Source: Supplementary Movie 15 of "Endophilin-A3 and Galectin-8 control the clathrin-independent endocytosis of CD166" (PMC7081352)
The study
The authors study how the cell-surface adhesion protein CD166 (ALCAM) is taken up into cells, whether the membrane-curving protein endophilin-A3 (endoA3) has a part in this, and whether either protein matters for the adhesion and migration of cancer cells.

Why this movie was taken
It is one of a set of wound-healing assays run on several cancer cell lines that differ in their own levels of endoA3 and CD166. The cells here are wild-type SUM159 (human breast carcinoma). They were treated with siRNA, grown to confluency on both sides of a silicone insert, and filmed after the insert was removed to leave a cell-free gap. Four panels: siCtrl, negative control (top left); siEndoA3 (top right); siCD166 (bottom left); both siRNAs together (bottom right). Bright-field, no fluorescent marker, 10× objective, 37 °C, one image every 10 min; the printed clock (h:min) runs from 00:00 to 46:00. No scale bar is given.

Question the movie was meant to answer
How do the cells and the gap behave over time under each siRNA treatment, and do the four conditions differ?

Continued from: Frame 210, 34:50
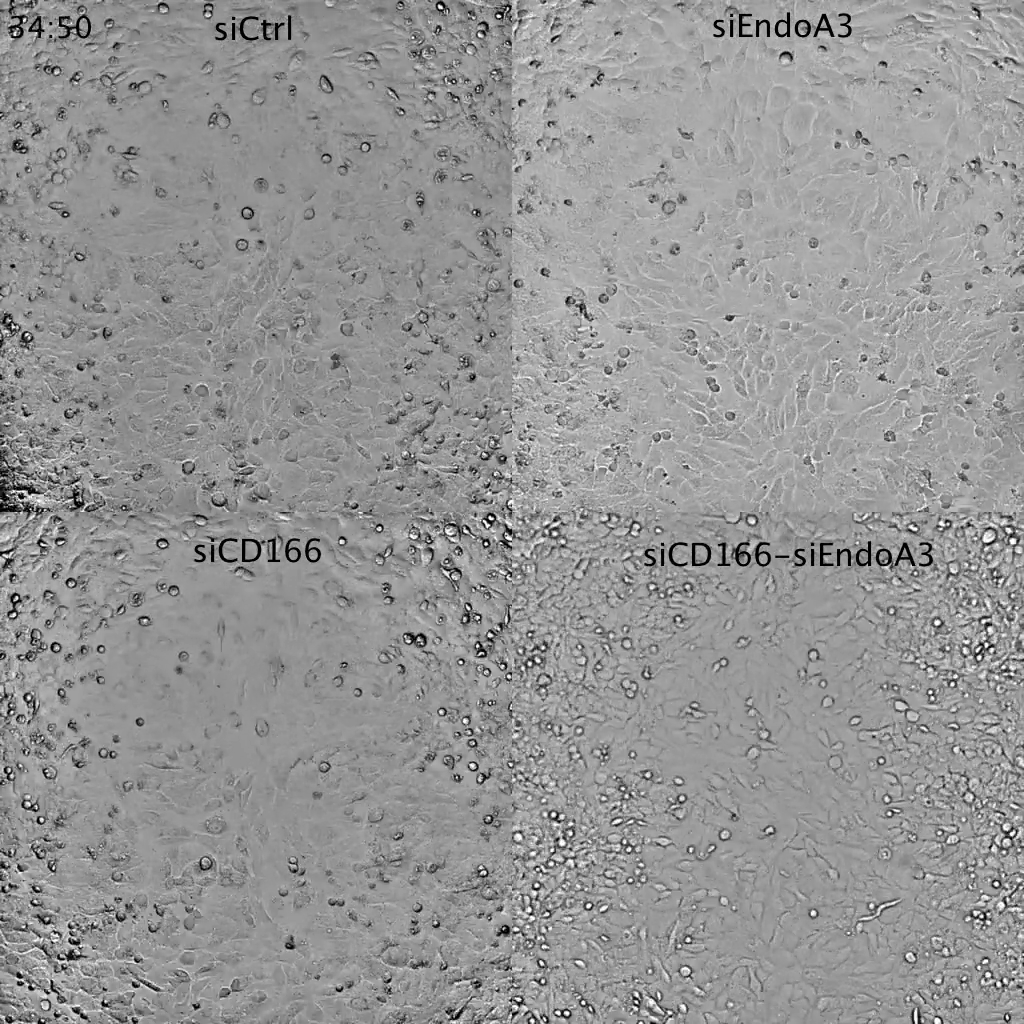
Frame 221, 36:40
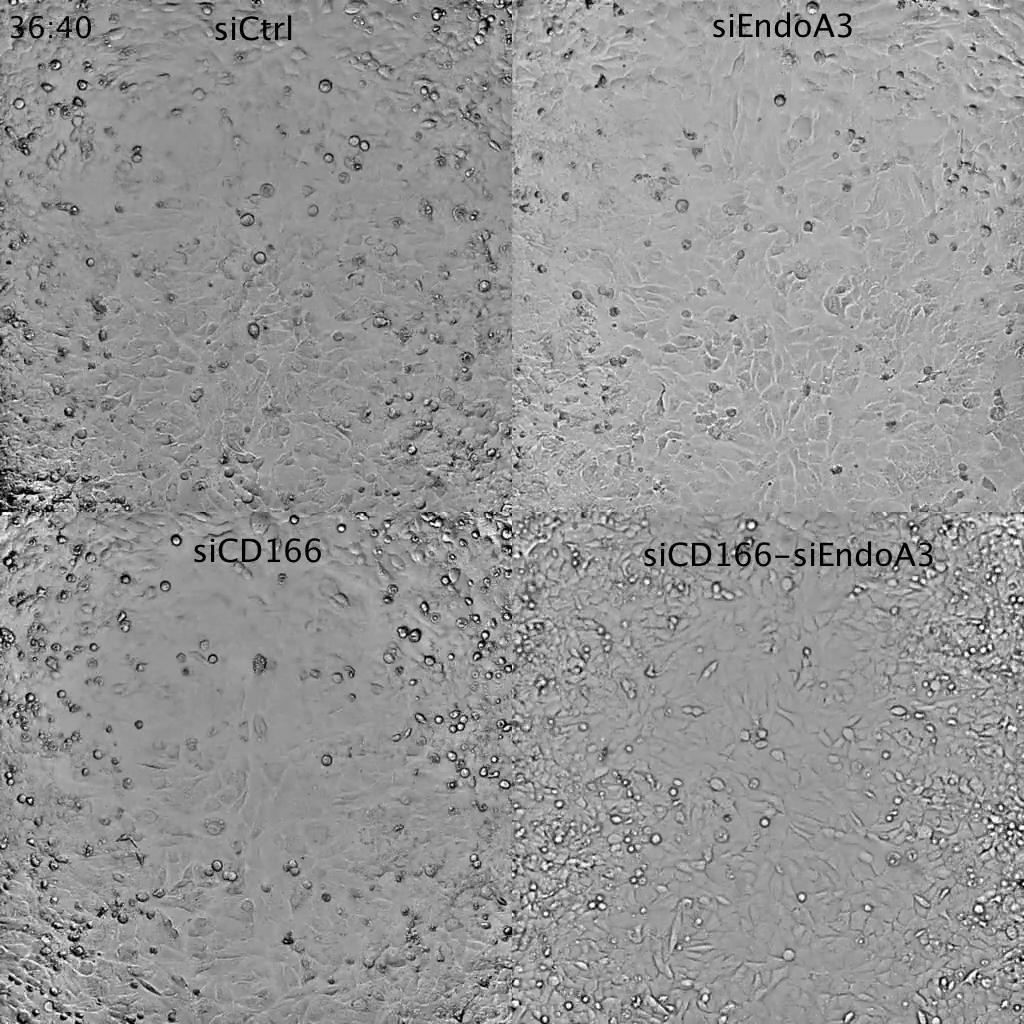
The siCD166 cells keep settling the last open area slowly, while the other three sheets are joined and only rearrange. The flattened oval left after the pairing in the gap stays attached, with a thin, elongated neighbour beside it, which supports stable re-adhesion after mitosis. At the edge of this area, another cell is round by 35:10, a tight pair by 35:50 and flattening again by about 36:20, a clear division. Nearby, the thin spindle cell tilts, then disappears from its place, and rounded cells gather close by, including a close pair. This could be another division, but the spindle cannot be followed continuously into that pair.

A dark, rough-surfaced cell appears above the oval within about 10 minutes, at 36:40, beside the faint outline of a flat cell. Its uneven outline suggests blebbing and death, or a dead cell drifting in, rather than smooth mitotic rounding, so this area may also be losing cells.

Near the control seam, several round cells shift slightly but stay single for nearly two hours, making loose attachment more likely than the mitosis suggested earlier. This is not peculiar to the knockdowns, so rounded cells alone cannot explain the siCD166 lag.

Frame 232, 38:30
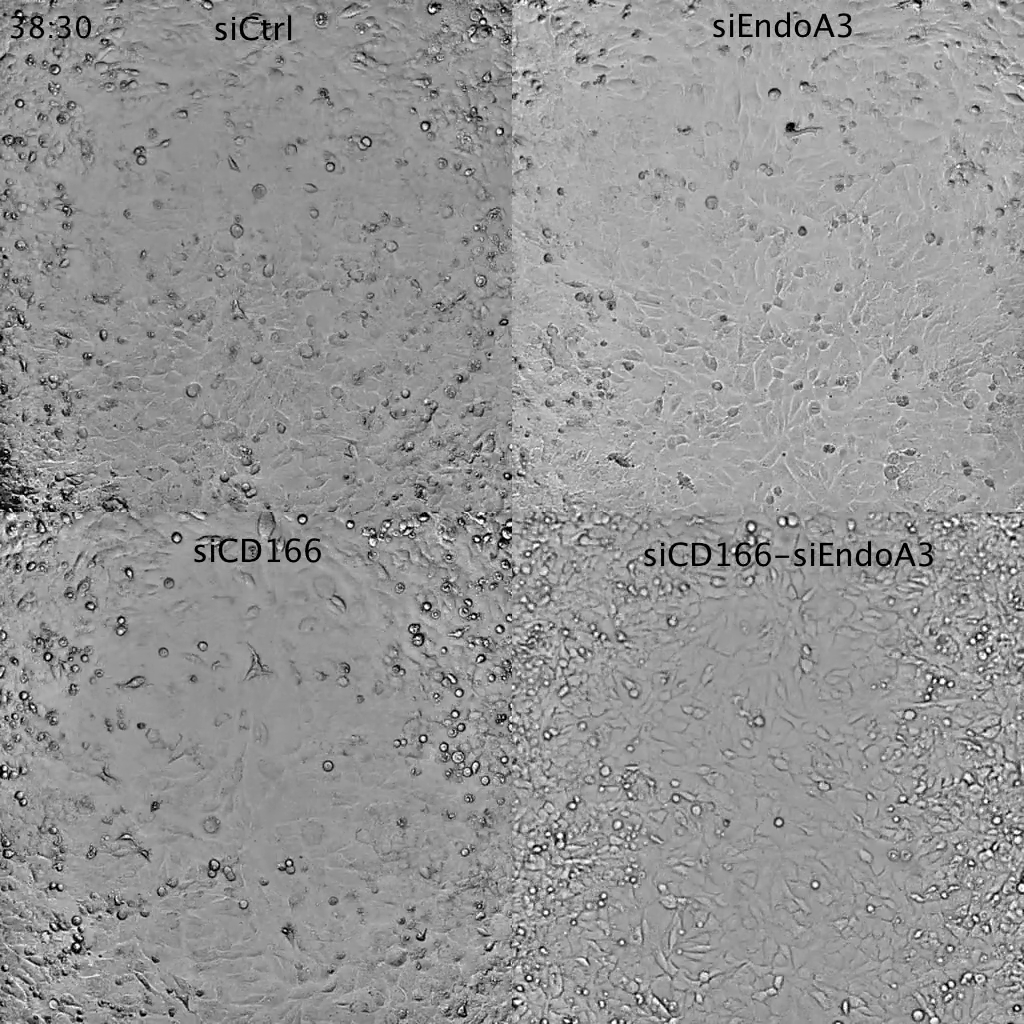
Two cells on closed or closing seams change abruptly in this interval. In siCD166, the dark, rough-surfaced cell above the flattened oval stays compact until about 37:00, pushes out pointed processes by 37:20 and becomes a three-pointed, stretched cell. Such extension from a compact body, sustained for an hour, favours a living cell building new adhesions, probably with contractile tension between its tips, over the death suggested earlier. To its left, near the rounded cells, another cell becomes distinct and elongated, while the oval remains attached.

In siEndoA3, a broad, flat cell in the joined seam turns granular across its whole area at 37:00, breaks into a rough, spiky mass by 37:20, and shrinks to a dark body with a long process by 37:50. This loss of a spread shape looks like a dying cell, perhaps leaving the process where it still holds the substrate. Because rough, pointed outlines also occur in this collapsing cell, the siCD166 cell's fate is not certain.

The other sheets stay joined. Reduced CD166, if achieved, does not appear to prevent late spreading, so the siCD166 delay is not a complete loss of adhesion.

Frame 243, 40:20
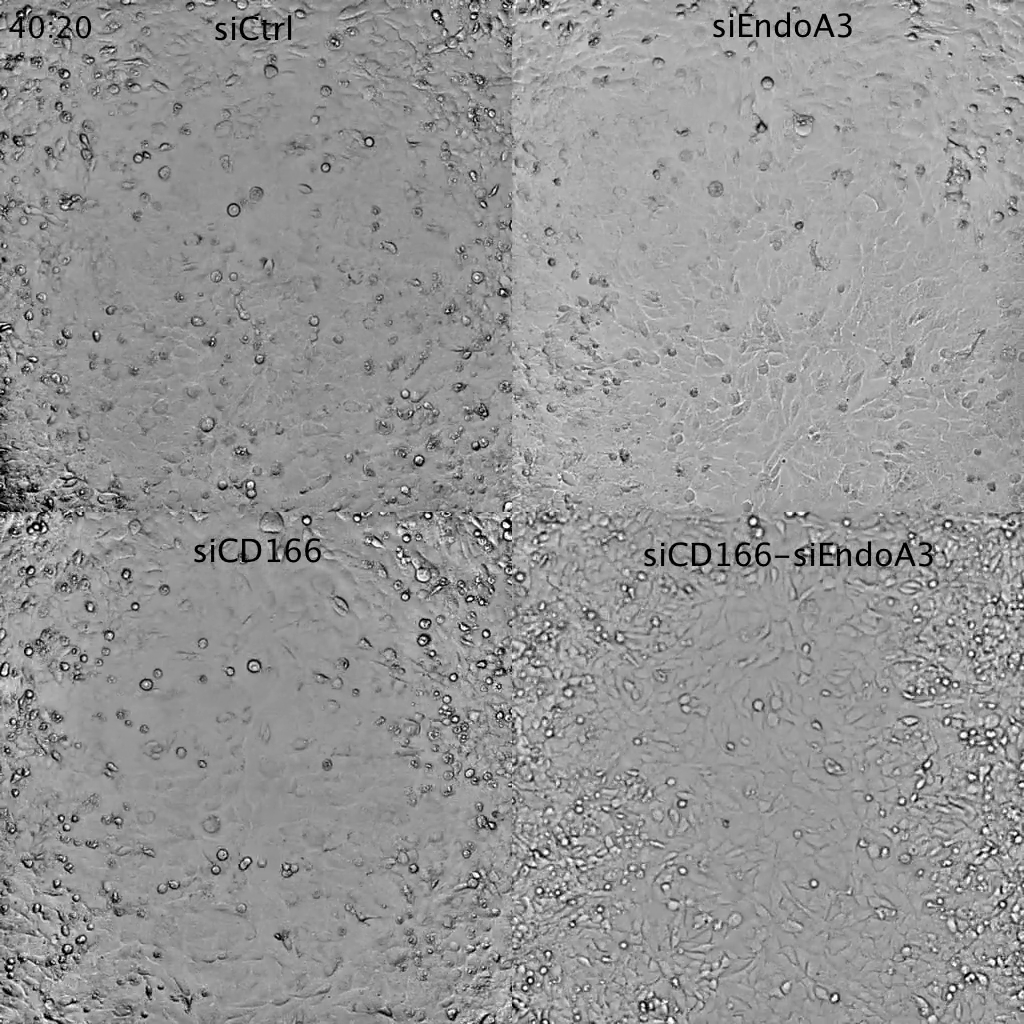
In siCD166, two spread cells in the last area to close let go of the substrate and round up, reversing part of the re-adhesion just described. The three-pointed cell holds its stretched shape until about 39:20, then pulls in its tips over the next hour, still with a short tail at 40:00 and smooth and round by 40:20. The elongated cell to its left shortens over the same period and is round by 40:00. Rounding in place fits entry into mitosis, when cells usually dismantle most integrin adhesions and stiffen their actomyosin cortex. Neither has divided by 40:20, so loss of weak grip remains possible, and the three-pointed cell's spreading was temporary. The flattened oval stays attached nearby.

The collapsing cell at the siEndoA3 seam curls up and loses its long process, and by 40:20 a vesicle-filled body with a clear bulge sits in exactly the same place. The sequence from flat to granular to shrivelled to ballooned fits cell death. A second dark, irregular cell appears beside it from about 39:10. The control and double-knockdown sheets remain joined, so nothing here newly separates the conditions.

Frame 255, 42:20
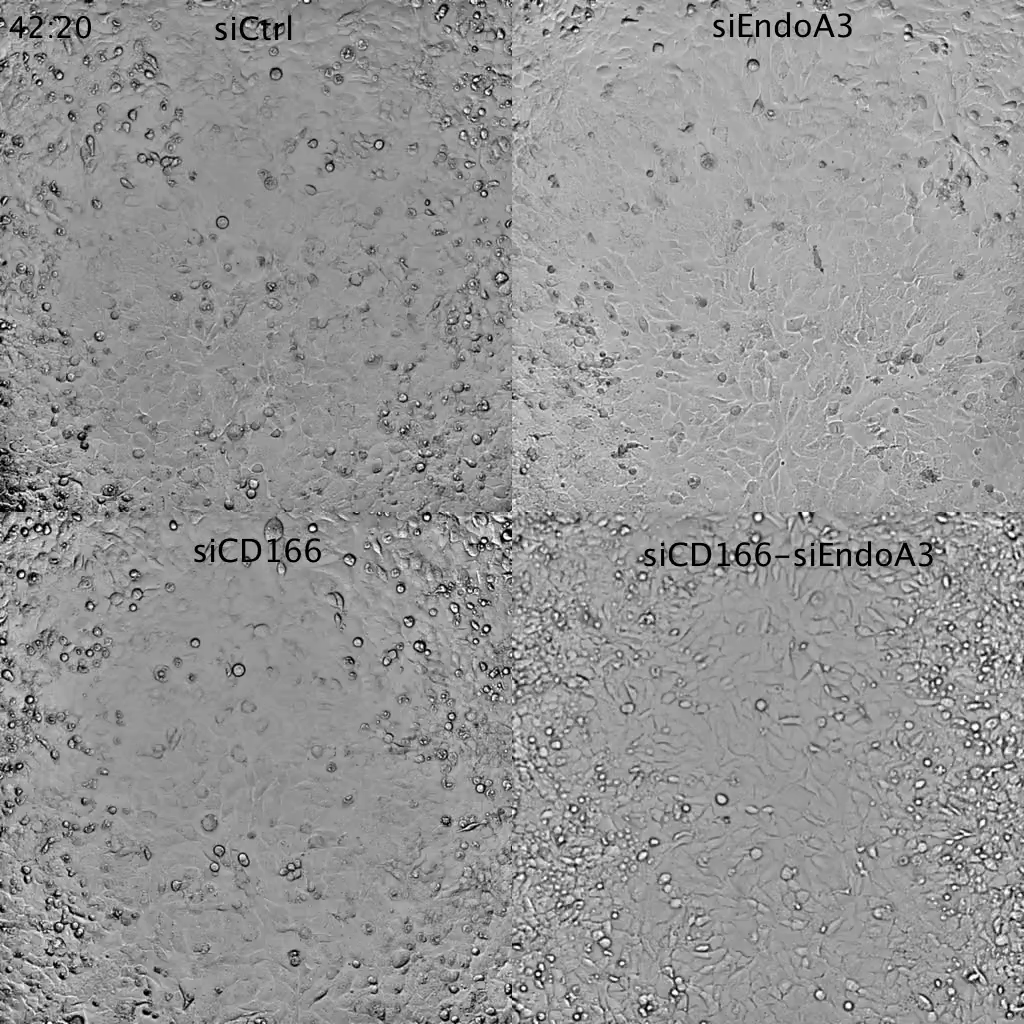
In siCD166, the two cells that had rounded up in the last area to close now behave differently. The left-hand one loses its crisp round outline between about 41:00 and 41:20 and becomes flatter and irregular, probably rebuilding substrate adhesions; no clear pair is seen, so a division is not established. The former three-pointed cell stays round and single, drifting slightly beside a small dark body. After more than two hours this makes loose attachment, or a prolonged mitotic arrest, likelier than the ordinary mitosis suggested earlier. The pale oval left after the earlier pairing fades by about 42:00 and can no longer be told from its flat neighbours. Faint outlines of very flat cells now show across much of the former gap, although a focus change may help reveal them.

At the siEndoA3 seam, the vesicle-filled body leaves its place by 40:30, drifts off and is gone by 41:00, so the dying cell has detached, and the sheet around it shows no lasting hole. Flat neighbours evidently still cover the spot. The control and double-knockdown sheets stay joined, so cell turnover and settling continue without reopening any seam.

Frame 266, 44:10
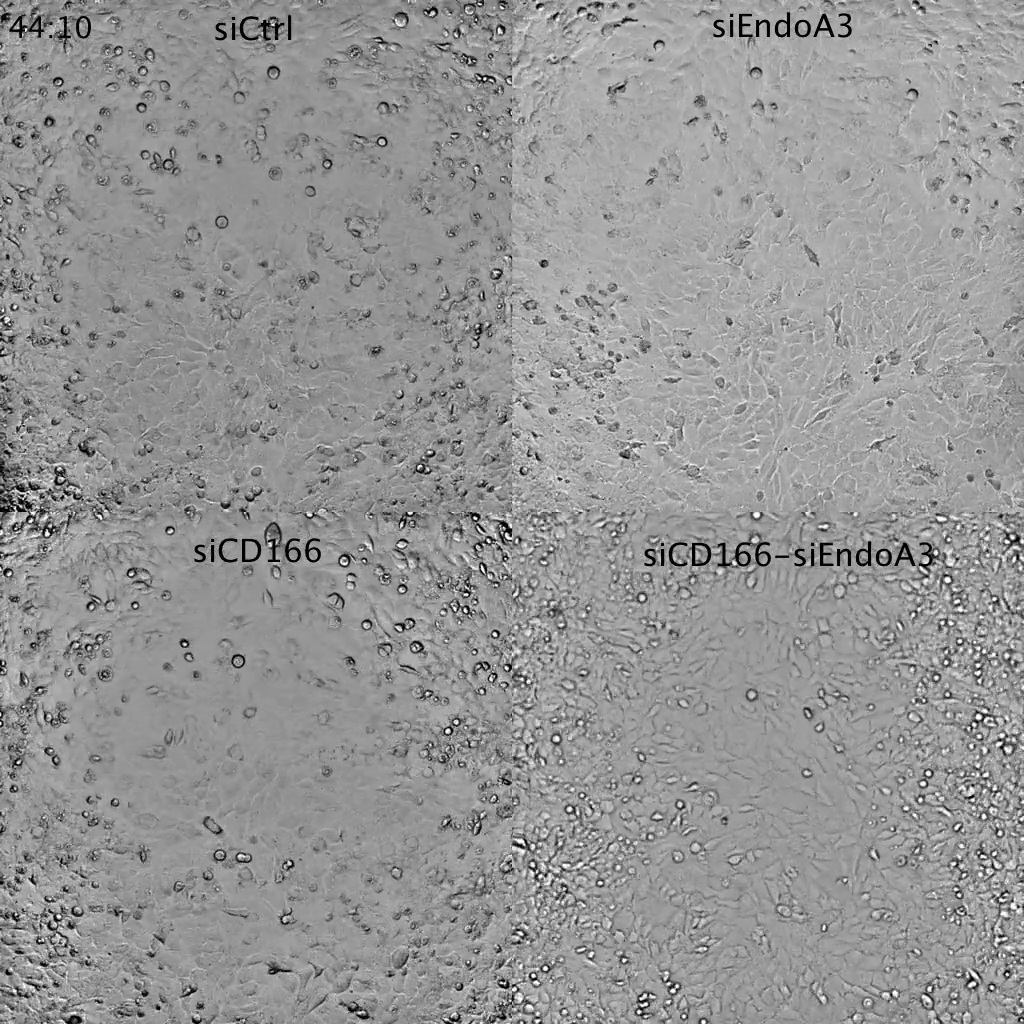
The siCD166 cells still differ in attachment across the last area to close. The former three-pointed cell stays round and single. The small dark body beside it fades by about 43:00, and the round cell then shifts by roughly one cell diameter before moving most of the way back by 44:10. It never visibly flattens, yet it does not leave, so it is probably held by a weak tether or by the flat cells beneath it. Neither loose attachment nor mitotic arrest can be excluded.

Lower in the former gap, a large, granular cell that was already round stays so until about 43:50, then lengthens into a capsule by 44:10. Elongation this quick could be anaphase, when spindle and cortex stretch the cell, but no daughters have separated. Above it, several flattened pale oval profiles stay in place, so other cells hold their adhesions in the same area.

The other three seams stay joined. Dark, irregular cells come and go in siEndoA3 without leaving holes, suggesting turnover on an intact layer. Nothing here newly separates the treatments.

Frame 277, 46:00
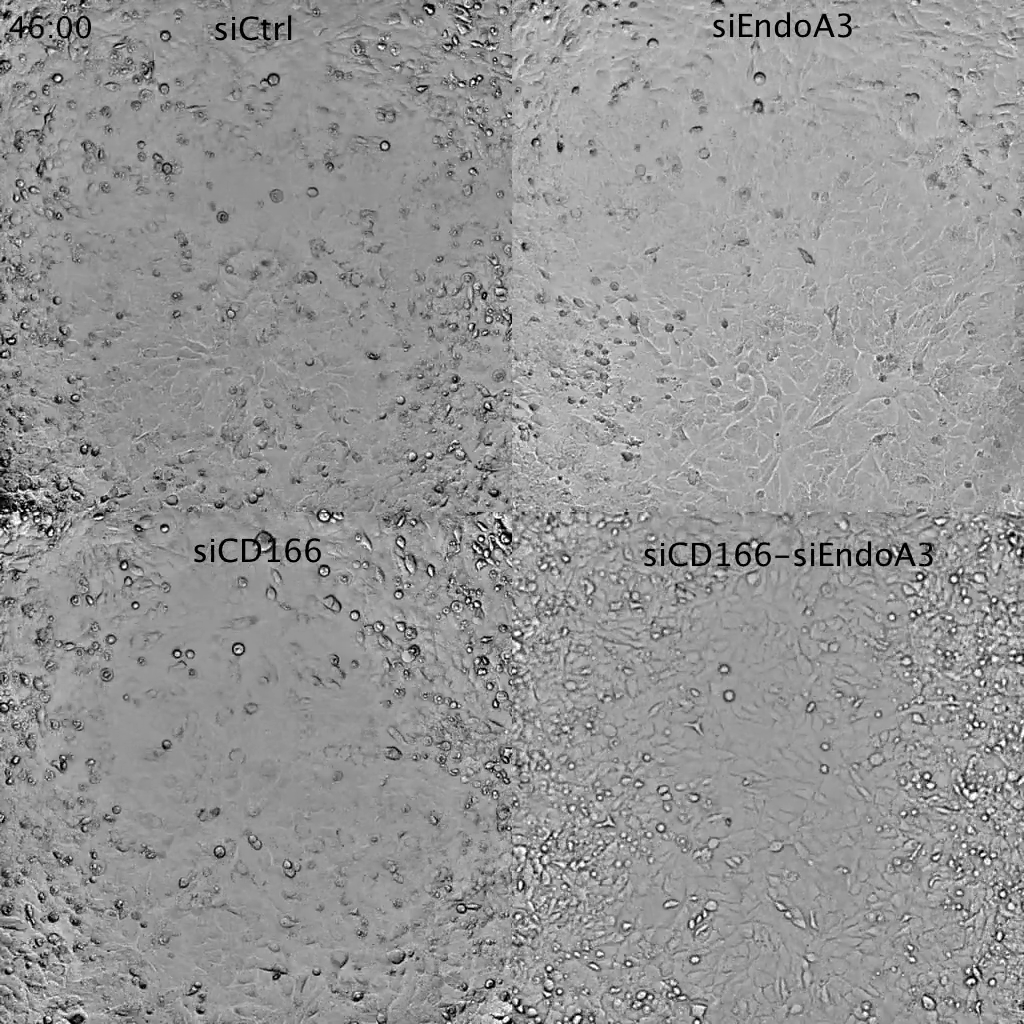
In siCD166, cells are still dividing and changing attachment in the last area to close. The capsule-shaped cell shortens into a compact, dark body by 44:20, is two-lobed by 44:40, and the lobes then part slightly but stay dark and only partly flatten. This supports division, although the cell had been round for several hours, so mitosis was probably prolonged and a damaged or dying cell is not excluded. Above them, one of a pair of narrow, flattened cells rounds up by about 45:40; it could be entering division, losing grip or dying. The large round cell in the upper gap still does not spread.

The other three seams stay joined, with only local rounding and stretching. All four gaps are therefore largely covered by 46:00, although very flat siCD166 cells hide any small bare patches. siCD166 closed last, but neither siEndoA3 nor the double knockdown shared a comparable delay. In one unevenly seeded field each, this does not establish that CD166 or endoA3 loss alters SUM159 migration.

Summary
SUM159 cells close the gap by collective migration. Front cells probably pull on the substrate with lamellipodia and integrins, and followers keep contact behind them. At 00:00 the margins are mostly straight. Some border cells bulge out by 03:10, and both sheets advance steadily from about 06:50. By 14:00 the control, siEndoA3 and double-knockdown gaps are roughly halved, while about three-fifths of the siCD166 gap remains. Leadership is temporary: the far-reaching double-knockdown leader of 16:30 rounds up and divides by 19:20, and its daughters lead again by 24:20.

Opposing cells first meet around 22:00 in siCtrl, siEndoA3 and the double knockdown. The remaining pockets then fill from their edges, with stretched cells fanning back from the contact points. These three are nearly sealed by about 26:30–30:20. The siCD166 sheets touch at about 28:20, but their upper gap fills slowly through flattening, division and re-spreading, and looks largely covered only late in the movie. Afterwards cells mainly rearrange, round up, die or divide, without visibly reopening the seams.

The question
The movie answers this partly. It shows clearly that all four conditions can migrate, join and largely close the gap (00:00, 14:00, 26:30, 46:00). Control, siEndoA3 and the double knockdown close at nearly the same rate: about a fifth or less of the gap is open in each at 22:00, and none leads consistently. siCD166 lags from about 11:40, with about a third still open at 22:00, mainly beside rounded, poorly spread cells. The double knockdown did not share that lag, which argues against a simple requirement for CD166. Nor did siCD166 lag in the same assay on genome-edited SUM159 cells (Supplementary Movie 16), where its gap closed at least as fast as the control's. Here, one unevenly seeded field each, low contrast in siCD166 and no view of knockdown efficiency mean that a moderate effect can be neither shown nor excluded. Replicate closure curves would be needed.

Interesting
1. Cells fan out radially from the points where sheets first meet (control 22:00–26:30, siEndoA3 26:30–30:20; a fan is still visible there at 46:00). First contacts may become tension foci that organise the seam. The pattern is clear; the tension is a guess. Traction-force imaging, or laser cutting at the seam, would test it.

2. The former gap stays covered by sparse, well-spread cells between crowded flanks, clearest in the double knockdown at 46:00. Spreading may therefore close gaps faster than cell density evens out. I am fairly confident of the pattern, less of the cause. Labelled nuclei, counted and tracked with and without a division blocker, would separate migration, spreading and proliferation.

3. Front cells divide and re-spread in place, with one round cell becoming a pair in siCD166 (05:30–06:10), control (15:30–15:50) and double knockdown (19:00–19:20). Division interrupts leadership while adding cells to the front. Some rounded cells stayed single for hours, and one siCD166 pair (33:20) merged into a single oval outline. Histone, membrane and integrin-adhesion reporters would distinguish mitosis, failed cytokinesis, arrest and detachment.

